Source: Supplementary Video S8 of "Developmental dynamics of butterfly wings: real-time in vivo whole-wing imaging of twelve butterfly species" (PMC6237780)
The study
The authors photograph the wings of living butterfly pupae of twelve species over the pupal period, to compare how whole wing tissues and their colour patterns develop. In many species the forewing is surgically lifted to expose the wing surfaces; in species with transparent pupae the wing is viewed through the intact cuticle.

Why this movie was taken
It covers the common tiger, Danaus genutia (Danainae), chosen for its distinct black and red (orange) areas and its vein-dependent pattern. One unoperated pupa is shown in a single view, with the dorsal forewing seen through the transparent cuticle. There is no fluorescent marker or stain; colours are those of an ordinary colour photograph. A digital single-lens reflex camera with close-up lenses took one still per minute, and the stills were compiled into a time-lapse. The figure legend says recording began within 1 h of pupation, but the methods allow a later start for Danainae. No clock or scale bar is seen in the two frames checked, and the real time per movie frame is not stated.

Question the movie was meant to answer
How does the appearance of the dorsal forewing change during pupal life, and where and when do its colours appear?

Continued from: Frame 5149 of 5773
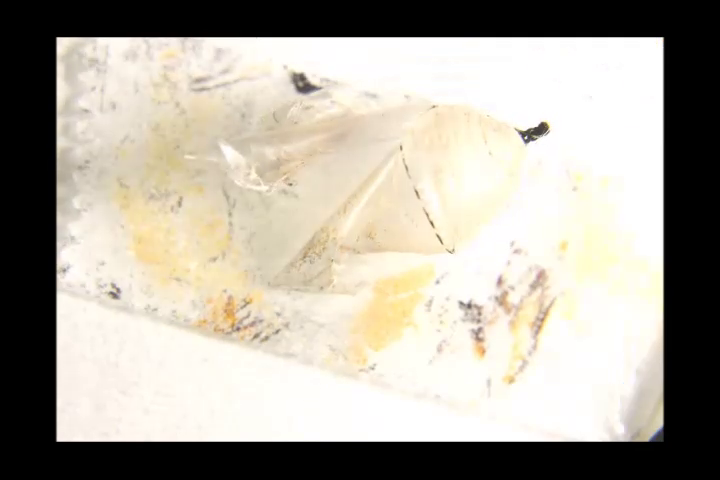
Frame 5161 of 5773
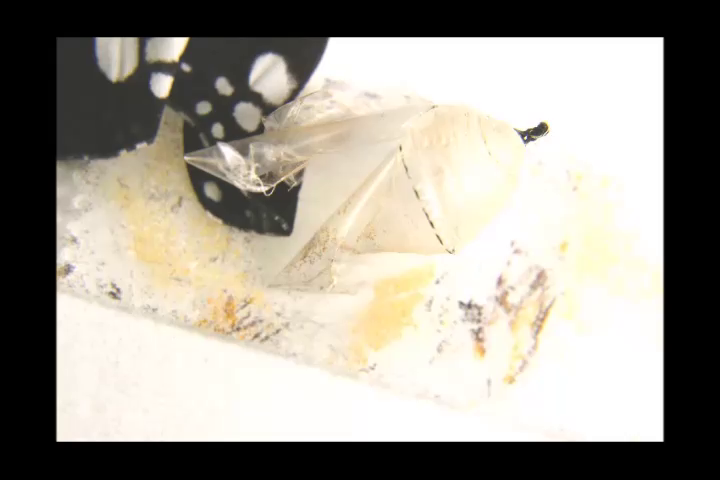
The newly emerged butterfly has expanded its wings, or nearly so, outside the view. Broad, flat wing areas come in beside the empty shell within about eight frames, then hold almost still. Even these partial views rival the old wing case in size, and the shell overlaps them, so closeness to the camera is a poor explanation. In other butterflies, haemolymph pumped through the veins unfolds the pleated epithelium. The cuticle then hardens and most epithelial cells die, leaving the wing to the dead scales and cuticle. None of that is resolved here.

The white islands and small marginal dots persist in a black field, supporting the idea that the pattern was fixed before expansion and simply enlarged with the wing. Fine dark lines cross some larger islands, probably melanized veins. No orange is visible, probably because only the outer parts are in view. I assume this is the same individual. The shell and stains barely change.

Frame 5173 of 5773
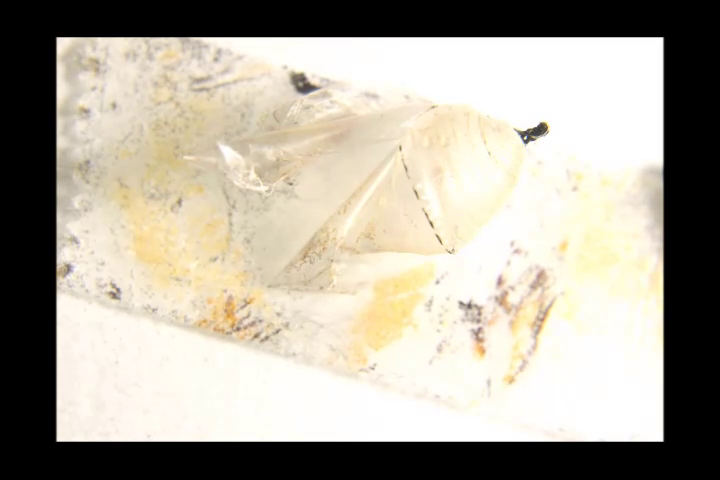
The butterfly has moved away from its shell: both black-and-white wing areas are gone midway through the interval and do not return by its end. The insect has probably walked off or shifted its perch, which would need working legs and a partly stiffened cuticle. In other butterflies, the hormone bursicon triggers the tanning that hardens expanded wings, but the frames do not show whether these wings were firm or ready for flight. A blurred grey patch now at the paper's far edge could be the insect or its shadow.

The shell keeps its place and folded shape, and the cremaster and dashed ridge line stay black, as expected of dead cuticle whose melanin was laid down earlier. Pale threads at the torn head end could be cast tracheal linings, which insects shed with the old cuticle, or simply shredded shell. The stains and dark specks where the wings lay may have been only uncovered, so they do not show fresh meconium release. Nothing further about wing colouring can be read here.

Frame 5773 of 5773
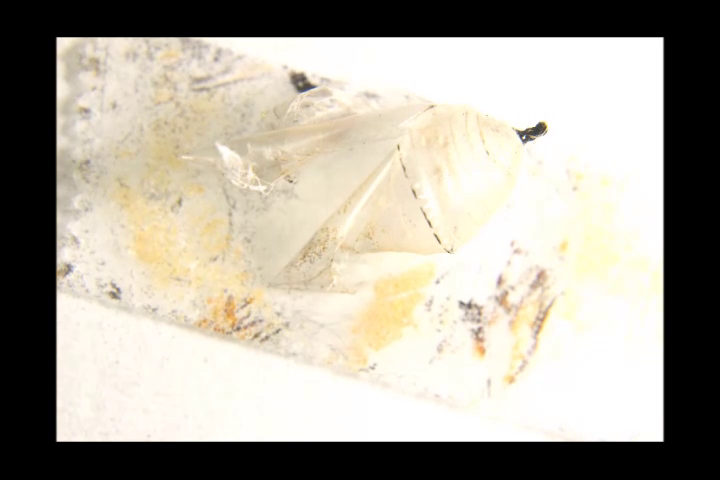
The butterfly returns briefly to the edge of the view, then leaves for good, and only its dead shell remains. Beside the grey patch at the paper's far edge, a black, straight-edged form edges in during roughly the first tenth of the interval. Both are then gone within ten frames and do not return. The dark form is probably part of a wing and the grey patch its shadow. Where the butterfly went, and whether it flew, cannot be seen.

The shell keeps its torn, folded shape without measurable change, with the cremaster and dashed ridge line still black, as expected of cross-linked cuticle and melanin that no longer depend on living cells. The presumed meconium stains neither spread nor multiply, so no further waste is released in view.

The movie's answer is an ordered one. Pale islands first show during a long unpigmented phase. Forewing black and orange then appear late and almost together, starting distally, with veins blackening after the spaces between them. The grey patch probably marks a male, but the hindwing is never seen to confirm it.

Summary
The pupa built its adult wing beneath a clear cuticle, with most visible pigmentation packed into a late, short phase. By frame 733, it had finished its outer cuticle, including a silvery abdominal band and golden glints. The forewing then stayed without red-orange or black past frame 4597. Its outer half lost its visible vein lines and paled by 2737 and grew cloudier by 3481, probably as scales grew and laid down chitin. The future white islands emerged from about 3650 and were clear by 4213, when a grey patch had also darkened beneath the wing. The appendages darkened by 4597. Tan tones and dark marginal specks appeared by 4837, then smoky black and orange by 4849. Scale cells probably made melanin and ommochromes on position-dependent schedules: black filled the tip by 4873, and veins within the orange blackened by 5005. White islands stayed pale. The mirror turned blue-violet by 5005 and had failed by 5113, probably as moulting fluid thinned the old cuticle. The butterfly had emerged by 5149 and expanded wing areas were visible by 5161. Its last trace left the view by about 5250. Real time per frame is not stated, so durations stay unknown.

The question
The movie answers this clearly for the order and place of visible colour on the exposed forewing, but only partly for timing. The wing passes from green and translucent (frame 1) through paler and cloudier (2737 to 3481) to patterned. White islands come first (from about 3650), before any forewing pigment is obvious. Pigment then starts distally: tan and marginal specks at 4837, then smoky black near the tip and amber mid-wing at 4849, while the base stays green. Black spreads between veins first (4873), and the veins follow (4897 to 5005). Orange extends toward the hinge, and the pattern is essentially complete by 5113. Ages in hours cannot be given, underlying tissue tints the early colours, and one pupa cannot show variation.

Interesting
First, scales between veins blacken before vein scales (4873 to 5005), although both end black. Vein scales may mature or switch on melanin genes later. I am confident of the order, not the cause. Staging scale growth and mapping transcripts of *yellow* and *Ddc* in dissected wings would test this.

Second, the white islands can be told apart more than a thousand frames before black fills in around them. Their scales may mature earlier or scatter more light. I am confident of the timing, less so of the cause. Electron microscopy of island and neighbouring scales around this stage would separate these.

Third, a fixed grey patch darkens by 4213, well before the forewing pigments. It is probably a male's hindwing scent patch melanizing early: only male *Danaus* carry one (PMC10889466), and a *D. chrysippus* pupa in the same study showed a similar patch and emerged with a black hindwing patch. The hindwing is never seen here, so a lesion is not excluded. Filming sexed pupae and dissecting at this stage would decide.

Fourth, the silvery band forms through changing tints by 733, turns blue-violet by 5005 and fails by 5113, before emergence. Layer spacing may be set during secretion and lost through digestion or drying. I am sure of the timing, less so of the mechanism. Reflectance spectra, electron microscopy at each stage and rewetting of shed shells would separate these.

